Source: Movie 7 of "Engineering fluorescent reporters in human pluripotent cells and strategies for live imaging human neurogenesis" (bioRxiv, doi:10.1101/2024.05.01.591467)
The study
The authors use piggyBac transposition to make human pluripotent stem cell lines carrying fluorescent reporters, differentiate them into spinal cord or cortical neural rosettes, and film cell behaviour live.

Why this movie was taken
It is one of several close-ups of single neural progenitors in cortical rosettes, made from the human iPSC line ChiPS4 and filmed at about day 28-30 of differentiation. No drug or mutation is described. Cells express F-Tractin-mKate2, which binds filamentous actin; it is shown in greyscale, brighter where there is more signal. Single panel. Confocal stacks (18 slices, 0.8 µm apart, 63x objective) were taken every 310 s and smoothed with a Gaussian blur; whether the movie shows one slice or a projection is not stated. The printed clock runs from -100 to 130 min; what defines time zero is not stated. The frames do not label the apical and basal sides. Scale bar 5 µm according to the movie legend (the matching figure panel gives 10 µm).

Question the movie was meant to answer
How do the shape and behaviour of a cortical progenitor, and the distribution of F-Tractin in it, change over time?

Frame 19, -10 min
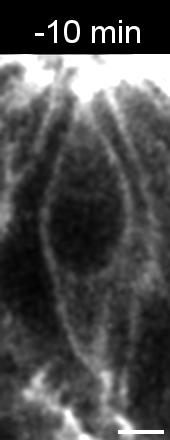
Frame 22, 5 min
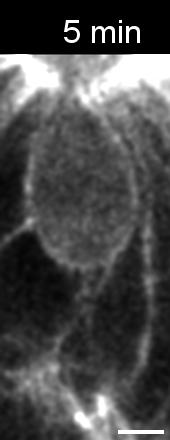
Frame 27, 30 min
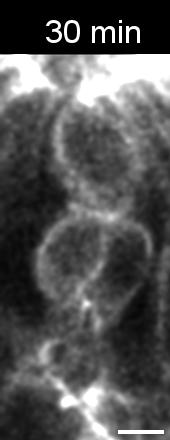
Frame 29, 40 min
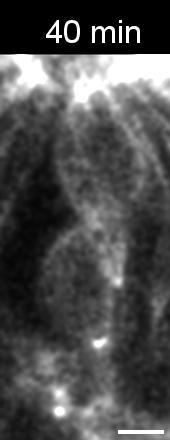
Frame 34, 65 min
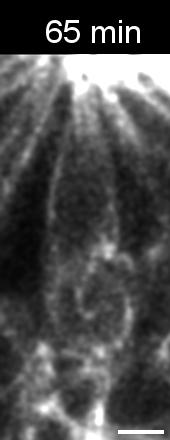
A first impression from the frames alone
Division along the apicobasal axis, leaving only one daughter visibly tethered to the apical surface. Frames: a dim band parallel to the belt crosses the rounded cell at 10 min, and by 30 min two rounded bodies are stacked apicobasally with an actin-rich interface. The upper one abuts the belt; the lower one shows no apical contact. Established: most early forebrain cleavages are perpendicular to the apical surface. Inference: this could separate apical from basal attachments and give a basal progenitor, outer-radial-glia-like cell or neuron, and the dim plate suggests orientation was set before furrowing. Single cell, and fate is unknown.

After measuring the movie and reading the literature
Progenitor divides into stacked upper and lower daughters
One human cortical progenitor rounds up at the inner surface of its rosette and splits into a daughter touching that surface and one beneath it, which is the horizontal division the authors filmed, labelled and counted (10 of 113 divisions).

First, what cannot be tested: the file has no DNA, junction or fate marker and no z-stack. Chromosome identity of the dim band, complete loss of apical contact and daughter fate are therefore inference. Everything below concerns one cell.

A neural progenitor usually rounds up at the apical surface and splits with a plane running apex to base, so both daughters inherit apical membrane. The first reader saw one cell doing the opposite. The pixels bear this out, and the authors chose the movie for that reason.

At 10 and 15 min an F-Tractin-poor band crosses the rounded cell, 18-19% darker than the rest of the interior; none of 200 noise images was as deep. Over a range of fit settings the band lies within 20° of horizontal in 81 of 81 and 79 of 81 fits. In Movie 6, a vertical cleavage, the same test gives 81 of 81 vertical in each of two frames. In both cells the band agrees with the later cleavage. Results that went the other way: at 0 min most fits are oblique (73 of 81), at 5 min they are mixed (44 horizontal, 37 oblique), and at 20 min there is no coherent band. Two further control frames also fail. The orientation was thus set before furrowing, but not demonstrably before 10 min.

Separation falls between 20 and 25 min. The actin-bright interface is about 11° from the belt edge. The upper daughter abuts the belt; the lower shows no apical process at 25 and 30 min. At 35 min only, an actin wedge joins belt and interface. It could be a process of the lower daughter, or the upper daughter's cytoplasm beside its reforming nucleus. Loss of apical contact is likely, not proven.

The source paper reports the essentials. Figure 4F shows this cell with the cleavage line and daughters marked; the legend counts 10 of 113 horizontal divisions; Methods define 'horizontal' as one daughter losing apical-junction contact just after cytokinesis. Figure 3F plots spinal rosettes. Figure S2 shows few TBR2 cells in fixed rosettes, which does not identify this pair.

No opened movie was shown to repeat it: 0 of 4, with Movies 2 and 4 only sampled. Elsewhere, horizontal and oblique divisions of human radial glia have been filmed (PMC5290330) and linked to apically detached daughters and endfoot regrowth (review PMC7892903); mouse Tis21-positive apical progenitors in PMC2398773 showed none.

Conclusion: a correct observation of the movie's labelled subject. What is left is small: a label-free plate-like band in two cells and an ambiguous one-frame wedge. Low interest.

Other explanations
(1) The lower daughter keeps or quickly regrows a thin apical process: about 20%. For: one-frame actin wedge at 35 min joining belt and interface. Against: not seen at 25-30 min, gone at 40 min, and within the width already held by the upper daughter, so it may be that daughter's own cytoplasm beside its reformed nucleus. (2) The two bodies are not sisters, or a focus change brings in a neighbour: about 4%. Against: the mother holds this place in frames 22-25, both bodies have post-mitotic filled cytoplasm, and they share an actin-rich interface in frame 26. (3) The dim band is noise or an illumination gradient: under 3%. Against: 0 of 200 noise images, flanked trough, stable to fit settings, vertical in the control. (4) Spindle rotation: under 5% after 10 min; cannot be excluded before, since frames 21-22 are oblique or mixed. (5) Dying cell: under 2%; normal sequence, both bodies remain for tens of minutes.

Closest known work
Nearest: source preprint 10.1101/2024.05.01.591467 (opened): same cell, same conclusion. Nearest independent: PMC5290330 (passages opened): time-lapse of human forebrain progenitors; of 12 radial glia 66.6% perpendicular, 16.6% oblique, 16.6% parallel to the ventricle; same division class in human tissue, with some fate staining. PMC7892903 (review, passages opened): oblique or perpendicular divisions leave a basal daughter without the apical junctional complex that can become outer radial glia; early detached daughters regenerate an endfoot (citing Fujita 2020, not opened). PMC12179144 (passages opened): live spindle angles in human iPSC cerebral organoids with GFP-tubulin. PMC2398773 (passages opened): mouse; no horizontal cleavage among Tis21-positive apical progenitors. PMC3625970, LaMonica 2013: could not be opened. Left as new: nothing biological; only that F-Tractin exclusion shows a plate-like band, in 2 cells.

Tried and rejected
A first band search with wide offsets locked on to cell edges in frames 21, 22 and 24; discarded and redone with a smaller circle, radial background and narrower offsets, then swept over 81 settings per frame. Orientation fixed from nuclear envelope breakdown: rejected, frames 21-22 are oblique or mixed. The 35 min wedge as proof of retained contact: rejected, one frame, inside the apical daughter's footprint. Finding a second horizontal division in Movie 4: 66 frames viewed, orientation not scorable. Checked: no duplicate frames in 18-33, mean intensity 53-72, body under 0.1% saturated.

